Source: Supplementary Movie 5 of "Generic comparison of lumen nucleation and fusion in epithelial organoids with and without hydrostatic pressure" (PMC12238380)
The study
The authors compare how fluid-filled lumens behave over time in three cultured systems (MDCK cysts, mouse pancreatic spheres and an epiblast model from mouse embryonic stem cells). Cells are seeded in microfabricated cavities that set the initial cell number, then covered with Matrigel.

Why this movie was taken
It is the live MDCK example in the comparison between the systems. It follows one cyst started from 8 cells, with no drug or mechanical perturbation described. The cells express E-cadherin (green, cell-cell junctions) and podocalyxin (red, apical marker lining the lumens). Left panel: green and red together; right panel: red alone. The right panel may be a projection or different rendering of the stack; this is not stated. Spinning-disk microscopy, z-stacks with 1 µm steps, one time point every 30 min. The printed clock is hh:mm, 00:00 to 45:00; the cyst's age at 00:00 is not given. Scale bar 10 µm.

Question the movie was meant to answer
How do the number, size and arrangement of the lumens in one cyst, and the cell junctions around them, behave over about two days?

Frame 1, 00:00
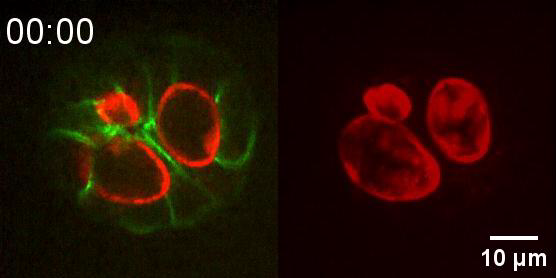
The MDCK cells have already built a polarised cyst, but with three separate lumens rather than one. In such cysts, each cell normally rests its basal side on the surrounding Matrigel, adheres to its neighbours laterally through E-cadherin, and turns a podocalyxin-coated apical membrane toward fluid. From other work, negatively charged podocalyxin helps keep facing apical membranes apart, while ion transport draws in water that tight junctions retain, so a lumen can grow by pressure and by added apical membrane.

Here podocalyxin forms closed rims around two large cavities, roughly 13–20 µm across, and a smaller one of about 9 µm, so apical identity is established at three sites. The smooth, rounded outlines of the large lumens suggest they are inflated. The small one has a thicker, more irregular rim, perhaps because it is less expanded or cut obliquely. E-cadherin is strongest where the three lumens approach one another, marking cell-cell contacts that still separate them; fainter contacts radiate toward the cyst's periphery.

The small lumen and its large neighbour overlap closely in the podocalyxin-only view, but an E-cadherin-rich band lies between them in the section. The experiment asks whether these partitions persist, or whether lumens fuse, shrink or multiply as the cyst grows.

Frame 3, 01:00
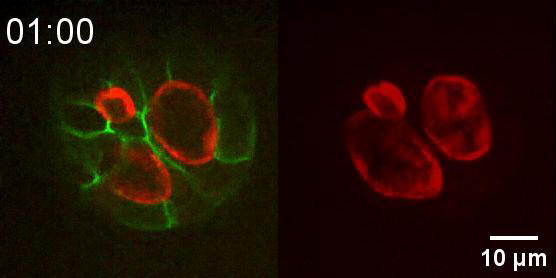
The cyst keeps its three lumens separate over this hour, and the cells between them are now easier to make out. E-cadherin has gone from a blurred cluster to thin lines meeting at junction points. These lines outline a wedge of cell between the small lumen and its large neighbour, with an apical face on the small one, so at least there the partition is cell body and not just two touching apical membranes. This sharpening probably reflects a slight rotation or shift of the cyst relative to the section more than new adhesion.

The same shift likely explains why the lower large lumen looks smaller and its podocalyxin rim more diffuse: its full outline in the podocalyxin-only view barely changes, which argues against collapse or drainage. The small lumen now shows a clear cavity inside a closed podocalyxin ring, so its earlier irregular look was probably partly an oblique cut. Fusion would require these cells to rearrange, and no opening is visible yet.

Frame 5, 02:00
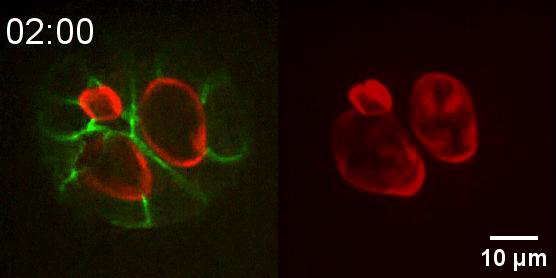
The cyst keeps its three separate lumens, and the partitions between them hold. The whole cyst drifts about 3 µm within its surroundings, but the lumens move together, so their neighbour relations are unchanged. Between the two large lumens, E-cadherin forms a straight band with a podocalyxin rim on either side. The simplest reading is that thin cells facing opposite lumens adhere there along their non-apical surfaces, so fusion would have to break or remodel this contact, not just join two apical membranes.

Beneath the small lumen, the E-cadherin contact now forms a more continuous arc, and the neighbouring large lumen reaches close to it in this section. That could mean thinner cells there, but the lumen's full podocalyxin outline is about the same size, so a slight tilt is likely too. The other large lumen is perhaps 5% longer, consistent with slow filling but within what rotation could produce.

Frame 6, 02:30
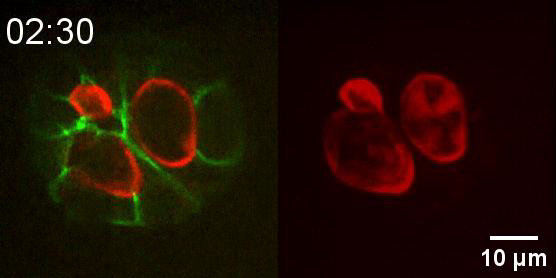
The three lumens stay separate and close to their earlier size, so the cyst shows no fusion or measurable filling in this half hour. It drifts about 2 µm as a unit, and the straight E-cadherin band between the two large lumens holds.

The small lumen's podocalyxin outline now tapers toward the cleft between its large neighbours. Its apical surface may be extending between adjoining cells, but a tilt could reveal the same point, and E-cadherin and a wedge of cell still separate it from the large lumen below in the section.

On the outer side of the other large lumen, E-cadherin now traces much more of one cell's bulging outline. That cell could be rounding before division, but without a DNA marker a shift in the section is equally plausible. Below the lower large lumen, a lateral contact still ends in a bright E-cadherin spot at the podocalyxin rim, consistent with a stable apical-lateral border between two neighbouring cells.

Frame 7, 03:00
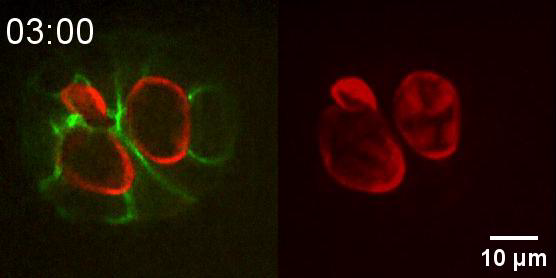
The cells between the small lumen and the lower large one now form the cyst's thinnest partition. The small lumen has lengthened toward the cleft between its large neighbours, and its podocalyxin rim fades at that end. The E-cadherin arc beneath it, nearly continuous half an hour ago, is now strong only at its outer end and at the central junction, with a faint stretch between them. Those cells may be thinning or sliding aside as the two lumens press together, which could precede fusion. A tilted section could also weaken both signals, and no clear opening connects the cavities.

The lower large lumen fills more of the section, but its full podocalyxin outline is almost unchanged, so this is not evidence of swelling. The E-cadherin band between the two large lumens remains intact, so any weakening is local. The bulging outer cell keeps its outline and shows no division, giving no new support to the idea that it was rounding for mitosis.

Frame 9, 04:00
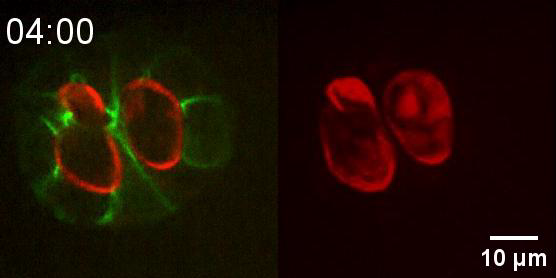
The small lumen and the lower large one now appear to share one cavity in this section, so the cyst is probably going from three lumens to two. The faint E-cadherin stretch between them is lost by 03:30 and has not returned at 04:00. No podocalyxin rim crosses the gap, while the rims on either side run toward a waist flanked by E-cadherin-rich junctions. The intervening cells have probably slid or thinned aside, letting the two apical surfaces become continuous around a neck.

The podocalyxin-only view still shows an edge under the small lumen. This could be the lip of an incomplete opening or a partition at another depth. Rotation could also have brought an existing connection into the section, so when it formed is uncertain.

The lower lumen's full outline is roughly 2 µm narrower, perhaps through reshaping or rotation. The E-cadherin band separating the other large lumen persists, so the merging is local.

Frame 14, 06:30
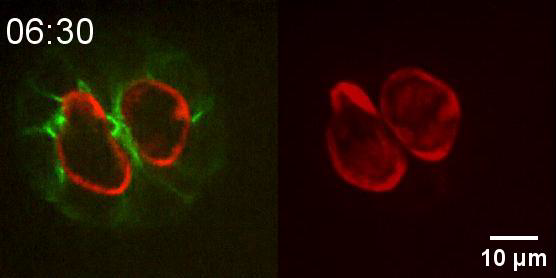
The cyst carries the merger of its small and lower large lumens further and now has two lumens. The waist still pinches the shared cavity at 04:30, then relaxes, and by 06:00 leaves one pear-shaped lumen with a continuous podocalyxin rim, still narrowed beside the outer E-cadherin cluster. In the podocalyxin-only view the edge under the small lumen also recedes, so at 04:00 it was probably the lip of an incomplete opening. The combined outline does not lengthen once joined, so the neck apparently widened by reshaping, probably as pressure and apical tension smoothed it. Podocalyxin stays dense at the former small end, perhaps because its apical membrane has not yet spread out.

The other lumen's full outline becomes about 2 µm wider, mostly by 04:30, and has gained roughly 15% in area since 01:00 with both axes longer, so slow filling is likelier than rotation alone. A podocalyxin-rich bump now marks its outer wall beside an E-cadherin contact, perhaps a cell's apex bulging inward. The outer cell's outline fades without visible division. Between the two lumens, E-cadherin becomes a shorter, broader band, probably a contact seen more obliquely, and the partition holds.

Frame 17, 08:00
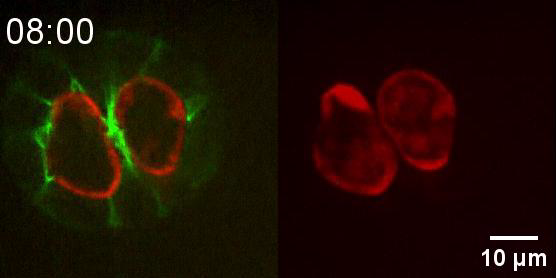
The cyst keeps two lumens, and the merged one rounds out further as the remnant of the small lumen opens. Its former small end widens from about 9 to 11-12 µm in the section, and the dense podocalyxin cap broadens in the podocalyxin-only view, so the old narrowing is relaxing, probably under pressure and apical tension. The full outline widens only about 1 µm, so this is mainly reshaping.

The outer wall of this lumen is being remodelled. Podocalyxin fades there from 07:00, and by 08:00 a thin E-cadherin line borders the cavity between two junctions. Neighbouring cells may be rearranging, or stretching may be thinning out podocalyxin; an obliquely cut wall could look similar. A brief jagged indentation there at 07:30, smooth again by 08:00, may be a cell shifting, but one frame cannot settle it.

The other lumen lengthens 1-2 µm and tapers, keeping its podocalyxin bump. Between the lumens, E-cadherin forms a longer, stronger band, so this partition shows no sign of opening.

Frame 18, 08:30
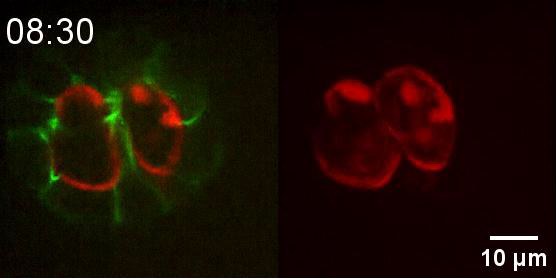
The cyst still has two lumens, but it has probably turned or shifted in depth, so the section now cuts them differently. In the podocalyxin-only view the lumens overlap where they previously only touched, while their full outlines stay within about 1 µm of their earlier size. The second lumen's narrowing in the section, from about 14 to 11 µm, is therefore unlikely to be drainage.

This view shows that the merged lumen still has a waist, flanked on both sides by E-cadherin-rich junctions where podocalyxin fades. Cells at the old border may still hold the neck in, though renewed constriction is possible. The cavity stays open across it.

In the second lumen, the podocalyxin bump is stronger and another dense patch stands out nearby, perhaps bulging cell apices or folded apical membrane seen face-on. Both appear within one half-hour step in both views, as expected if a different part of the wall has come into view and not if membrane had newly gathered there. Between the lumens, E-cadherin splits into a compact junction at the waist and a fainter band, and the partition persists.

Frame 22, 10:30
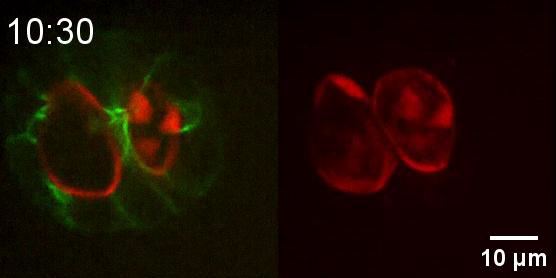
The cyst keeps two lumens, both now somewhat larger, and the merged one loses most of its remaining waist. Its outer wall bows outward by 09:30, and by 10:30 the section shows one smooth, tapered cavity, about 2 µm wider than before. The full podocalyxin outline gains about 2 µm in length and 1 µm in width, so modest filling probably accompanies the reshaping; some change in viewing angle may contribute. Cells at the old neck seem to have yielded, probably to luminal pressure, leaving E-cadherin clusters outside the rim.

The second lumen's full outline gains a few percent over these two hours. At about 280 µm² it is some 40% larger than at 01:00, with both axes longer, which rotation alone would not easily produce; it has probably been filling slowly behind its closed partition. Three podocalyxin patches now occupy its section. The same patches were already in the podocalyxin-only view, so the section has probably moved closer to the wall carrying them. Their angular, straight-edged shapes suggest individual cell apices rich in podocalyxin, weakening my earlier idea of an inward bulge or folded membrane.

The lumens now abut along a flattened face rather than overlapping, and the E-cadherin partition remains closed. A hazy E-cadherin patch appears just inside the merged lumen beside it.

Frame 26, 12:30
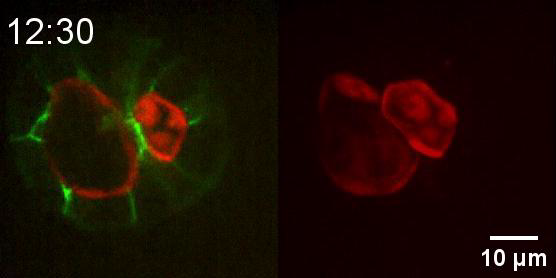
The second lumen is now shrinking while the merged one expands, the first clear change in relative size without visible fusion. The second lumen's full podocalyxin outline drops from about 22 to 16 µm in height, gradually at first and fastest after 12:00, and goes from a rounded oval to a crumpled polygon. Because the full outline contracts along with the section, this is hard to explain by rotation alone. Its podocalyxin rim thickens and brightens and the three patches crowd together, as expected if fluid leaves faster than apical membrane is removed.

The merged lumen barely grows until 12:00, then in the same half hour as the fastest shrinkage its section gains about a quarter in area, spreading about 2–3 µm toward its neighbour, with its podocalyxin dimmer, perhaps because its apical membrane is stretched. This timing favours fluid passing from one lumen to the other, though the second could instead lose fluid outward or be compressed while the first expands into the freed space. In early mouse embryos small cavities do exchange fluid between cells, but apical lumens are generally sealed by tight junctions [PMC8445475], so transfer would need a leaky or opened seal. The E-cadherin band between them stays strong and compact, and no opening is visible here; one could lie at another depth or be below this resolution.

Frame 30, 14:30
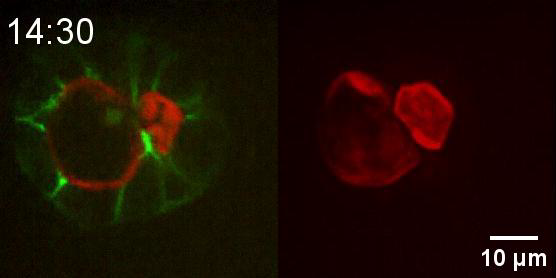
The second lumen keeps shrinking, but more slowly. Its full podocalyxin outline falls from about 16 to 12-13 µm across and from 16 to 14 µm in height, with most of the loss before 14:00. Its podocalyxin patches blend into a dense, angular mass with only narrow dark gaps left in the section, as expected if fluid leaves while apical membrane stays behind and crowds.

The merged lumen expands a little more until 13:00, its section gaining about a tenth, then gives up much of this as it rounds up, ending about 1 µm wider and 1–2 µm shorter. Transfer from its neighbour could account for the gain up to 13:00, but the loss after that has no visible matching gain, so outward leakage, reabsorption or compression by surrounding cells probably takes part.

Between the lumens, the E-cadherin band shortens to a compact junction. Above it, E-cadherin and the merged lumen's podocalyxin rim both become faint. The partition may be thinning there, or be cut obliquely; no clear opening appears. The faint E-cadherin patch beside the band now lies apart within the merged lumen's outline as the band moves away from it, perhaps a cell contact out of focus or a cell fragment.

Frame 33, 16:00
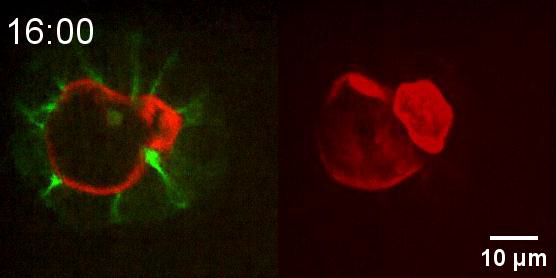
The cyst is probably joining its collapsed second lumen to the merged one, going from two lumens to one. The strong E-cadherin junction between them retreats about 4 µm toward the periphery and, by 16:00, sits as a wedge at the lower corner of the contact with one lateral contact trailing outward. No E-cadherin crosses the gap between this wedge and the contact above it. The merged lumen's podocalyxin rim now runs up to the second lumen on both sides, and the dark gap inside the second lumen appears to face the larger cavity. Neighbouring cells have probably withdrawn or thinned, as at the first fusion, supporting the partition thinning suspected at 14:30.

The podocalyxin-only view still shows a complete edge around the second lumen, so the opening may be partial, or this may be folded apical membrane. Its full outline has stopped shrinking and is about 1 µm taller, while the merged lumen grows only slightly. Podocalyxin brightness and contrast step up abruptly at 15:00 across the whole view, a recording or display change, so the stronger signal is not new apical marker. The faint round E-cadherin patch stays in place, its identity unresolved.

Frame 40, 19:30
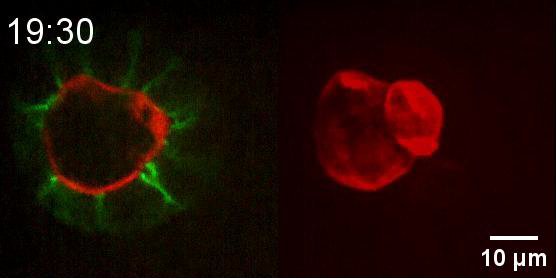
The cyst now has essentially one lumen: the collapsed second lumen opens into the merged one and its apical membrane becomes part of the common wall. Between 16:30 and 18:00 the cavity spreads into the lower half of the old lumen, and podocalyxin forms a continuous rim past the former boundary. The E-cadherin wedge there stops indenting the cavity and becomes a small forked junction outside the rim, so the cells that held the partition now probably sit side by side in the wall.

The second lumen's outer wall moves inward about 2 µm and the joint cavity becomes rounder without clear overall growth, which fits reshaping by apical tension more than swelling. Dense podocalyxin around a 1–2 µm gap persists, probably folded apical membrane or a remnant of the partition. The podocalyxin-only outline of the old lumen no longer shrinks and even widens slightly, and its centre darkens for a time; its edge may now be the lip of the opening.

The round E-cadherin patch fades by 19:00, having dispersed or left the section.

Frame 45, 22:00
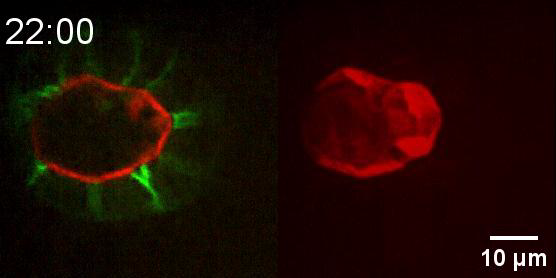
The cyst continues absorbing its collapsed second lumen: the section shows one lumen with little trace of a boundary, but a shoulder and part of the old edge remain in the podocalyxin-only view. The thick podocalyxin mass on the old lumen's outer side thins to a smooth rim, while its 1–2 µm gap widens and opens into the main cavity by 21:30–22:00. Only a short podocalyxin spur remains in the section, probably a fold or the last of the partition. In the podocalyxin-only view, the old lumen's inner edge breaks up, supporting the idea that it was the lip of an opening. Crowded apical membrane is probably unfolding into the shared wall, though some may be internalised.

The joint lumen lengthens about 3 µm along the axis through the old lumen and narrows by about 2 µm across it. Its full outline changes similarly and neither view gains much area, so this is reshaping, perhaps with some rotation, rather than clear filling. The forked E-cadherin junction stays outside the rim, and another contact sharpens at the old lumen's outer wall, consistent with cells now sharing one continuous wall.

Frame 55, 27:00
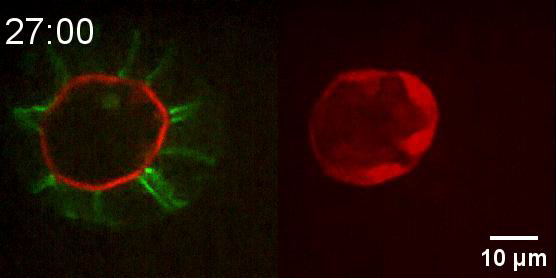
The cyst now rounds its single lumen, erasing the last shape left by the second fusion: the shoulder at the old boundary in the podocalyxin-only outline smooths out mainly by 25:30. The lumen shortens by 1–2 µm along its long axis and widens about 2 µm across it, in both views. This suggests mainly pressure and apical tension evening out the wall; area rises by several percent in section and less in the full outline, so any filling is slight.

The podocalyxin spur fades gradually, probably as the fold flattens or leaves the section. Dense, angular patches remain over the old lumen's wall, perhaps because its cells keep their podocalyxin-rich apices; within each cell, tight junctions normally keep apical membrane components apart from the lateral membrane, so patches could mark individual cells.

E-cadherin contacts radiate from the rim, consistent with a single cell layer. The forked junction opens into two roughly parallel lines, possibly flanking a narrow cell or showing one contact obliquely. A faint round E-cadherin patch sharpens inside the lumen's outline, still unidentified.

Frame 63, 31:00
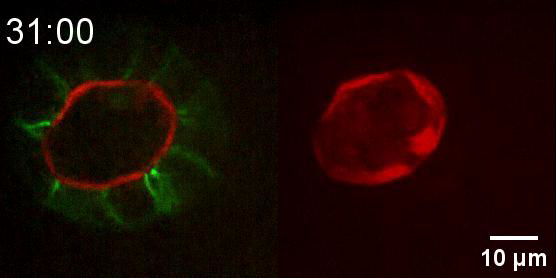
The cyst keeps one lumen, but the rounding I described at 27:00 does not last: the cavity gradually becomes a slanted oval. Its wall flattens beside the E-cadherin-rich contact on the side away from the old second lumen, and by 31:00 also near the forked junction opposite. In section the lumen is about 1 µm longer and 1.5 µm shallower; the full podocalyxin outline flattens at the same places without clear overall growth. Cells there may be pushing inward or raising apical tension while pressure is modest, though rotation could contribute.

E-cadherin at the first contact condenses from a split into a bright line ending at the rim, perhaps as cells align or the section shifts. The forked junction looks single around 28:30–29:30 and then double again, so this is probably viewing angle rather than remodelling.

Podocalyxin over the old lumen's wall thins from a broad patch to a strip, mostly by 29:00, while its neighbour becomes compact. Those apices may be spreading, turning edge-on or internalising podocalyxin.

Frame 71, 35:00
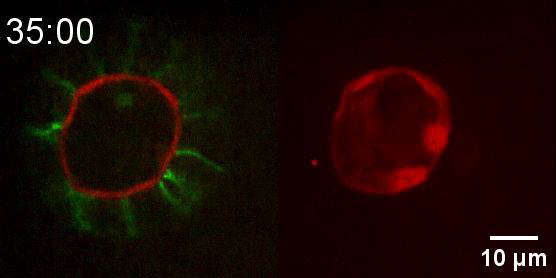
The cyst rounds its single lumen again, so the slanted oval at 31:00 was a temporary shape, not the start of a new partition or collapse. Both the section and the full podocalyxin outline become about 2.5 µm taller and 2.5 µm narrower. The height increases mostly in one half-hour step at 33:30, and the narrowing follows. The section is about 14% larger in area at 33:30 than at 33:00; much of that is gone by 35:00, but it stays about 6% above its 31:00 value and the full outline about 4%, so slight filling probably accompanies the reshaping. Pressure and apical tension are probably evening out the wall as cells adjust, though rotation could add to the change.

Rounding is incomplete beside the outer E-cadherin contact, where the wall stays flattened or slightly indented; cells there may hold the apical surface under tension. E-cadherin contacts still radiate outward, with none crossing the cavity, consistent with one stable epithelial layer.

The podocalyxin strip broadens again into an angular patch by 34:30, so its earlier thinning was more likely an edge-on view or a reversible change in the apex than lasting internalisation.

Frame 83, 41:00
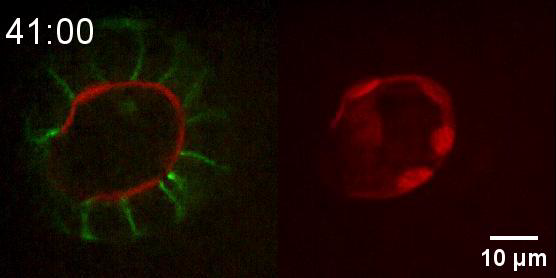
The cyst still has one lumen, but one sector of its wall now yields outward while the neighbouring wall holds. Between the bright outer E-cadherin contact and the contacts below it, the podocalyxin rim, already weaker than elsewhere, dims steadily from about 38:00, losing roughly two thirds of its signal by 41:00 while the rest of the rim loses little. It bows outward by 2–3 µm, mostly after 39:00. The full outline fades and bulges there too, so a shifted section alone is unlikely.

The dimming starts abruptly at the E-cadherin contact, where the rim now forms a sharp notch. This suggests that one or a few cells are stretching and thinning their apical surface under pressure, held at their junction with stiffer neighbours. Such strong dimming may also need podocalyxin internalisation or poor expression. A wall breach is possible, but no drainage is visible. In the podocalyxin-only view a broad patch emerges next to this sector from about 39:00–40:00, probably another cell's apex seen face-on as the wall tilts or as apices there become more unequal.

The lumen widens by about 2 µm, while its roof lowers by less than 1 µm and its section area rises only a few percent, so redistribution with modest filling is likely.

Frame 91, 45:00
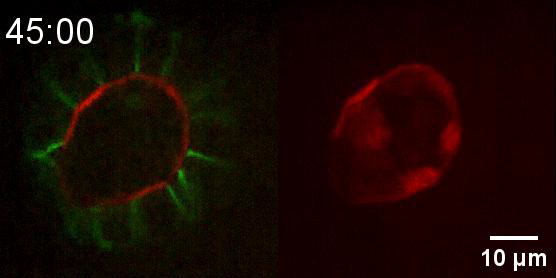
The cyst ends with its single lumen intact and rounding again: the inward notch at the outer E-cadherin contact largely flattens, and the opposite roof lifts. The section becomes about 2–3 µm taller with little change in width; the full podocalyxin outline heightens similarly, mainly from 42:30. Pressure is probably evening out the wall as cells adjust, and a gain of about 6% in section area suggests modest filling.

The yielding sector bows out no further. Its podocalyxin stays weak, but a thin rim is still traceable, and the cavity does not shrink, which argues against the breach I considered at 41:00. The abrupt change still sits at the same E-cadherin contact, bright podocalyxin patches keep their order around the wall, and the face-on patch next to the weak sector stands out more clearly, so cell-to-cell differences in apical podocalyxin are likely, with stretching a possible contributor.

E-cadherin contacts still radiate outward with none crossing the cavity. This cyst has therefore gone from three lumens to one through two apparent fusions, the second after one lumen collapsed, and then stayed single while changing shape and slowly enlarging.

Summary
MDCK cells adhere laterally through E-cadherin and face fluid with podocalyxin-rich apical membrane. From other work, ion-driven water entry and apical tension set lumen shape. At 00:00 this cyst already held three lumens separated by E-cadherin-rich cell contacts. The partition between the small lumen and a large neighbour weakened around 03:00. The two apparently shared a cavity by 03:30–04:00, which smoothed and probably filled slightly through 10:30, while the other large lumen's full outline grew by about 40% from 01:00 to 10:30. That lumen then collapsed, from about 280 to 120 µm² in outline by 14:30, and its podocalyxin crowded. The merged lumen expanded just as the collapse was fastest (12:00–13:00), then stopped gaining. The E-cadherin partition withdrew toward the periphery around 16:00, the cavities joined by 18:00–19:30, and the old boundary smoothed out by about 25:30. Crowded apical membrane probably unfolded into the shared wall. The single lumen then persisted, alternating between oval and rounder shapes while its section area rose by about a fifth from 22:00 to 45:00. One weakly podocalyxin-labelled sector bowed outward around 39:00–41:00. By 45:00 the lumen measured about 26 by 26 µm in section.

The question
The cyst went from three lumens to two to one, and no new lumen appeared. Lumens that began as adjoining cavities joined only after the E-cadherin contacts between them receded; by 22:00 and 45:00 these contacts radiate outward from one rim and none crosses the cavity. The movie answers number and arrangement clearly (00:00, 04:00, 12:30, 22:00, 45:00), though exact opening times are uncertain. It answers size partly: before the collapse, the separate outlines together grew from roughly 530 µm² at 01:00 to about 640 µm² at 10:30, fell to about 510 µm² by 14:30, and the single lumen later enlarged again. The final cavity is larger than any starting one, but depth and total volume were not measured, rotation confounds sections, and brightness jumps at 15:00 for recording or display reasons. Slow growth before fusion fits lumens expanding into each other, but one cyst does not establish what drives fusion, or how typical it is.

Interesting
First, the two fusions took different routes: the small lumen joined without clear prior shrinkage, whereas the second lumen grew for hours and then collapsed first. The merged lumen's gain at 12:00–13:00 makes fluid transfer to it plausible; the loss after 13:00 had no matching gain, so leakage outward or compression probably also took part. Pressure-driven exchange between cavities is known in early embryos, though apical lumens are usually sealed by tight junctions [PMC8445475]. I am confident of the shrinkage and its timing, not its cause. Volumetric segmentation, dextran loaded into one lumen and local puncture would separate these.

Second, angular podocalyxin patches persisted in the wall after fusion, suggesting that individual apices keep different podocalyxin levels. Moderately sure; folds or viewing angle could contribute. Mosaic membrane labels and photoconverted podocalyxin could show whether patches follow cells or mix.

Third, the weakly labelled sector lost about two thirds of its podocalyxin signal and yielded outward beside an abrupt notch at an E-cadherin contact (41:00), then held. Its cells may have softer apices or lower apical tension; low podocalyxin could be cause, consequence or coincidence. This is tentative. Myosin imaging, apical laser cuts and an independent apical marker would test it.

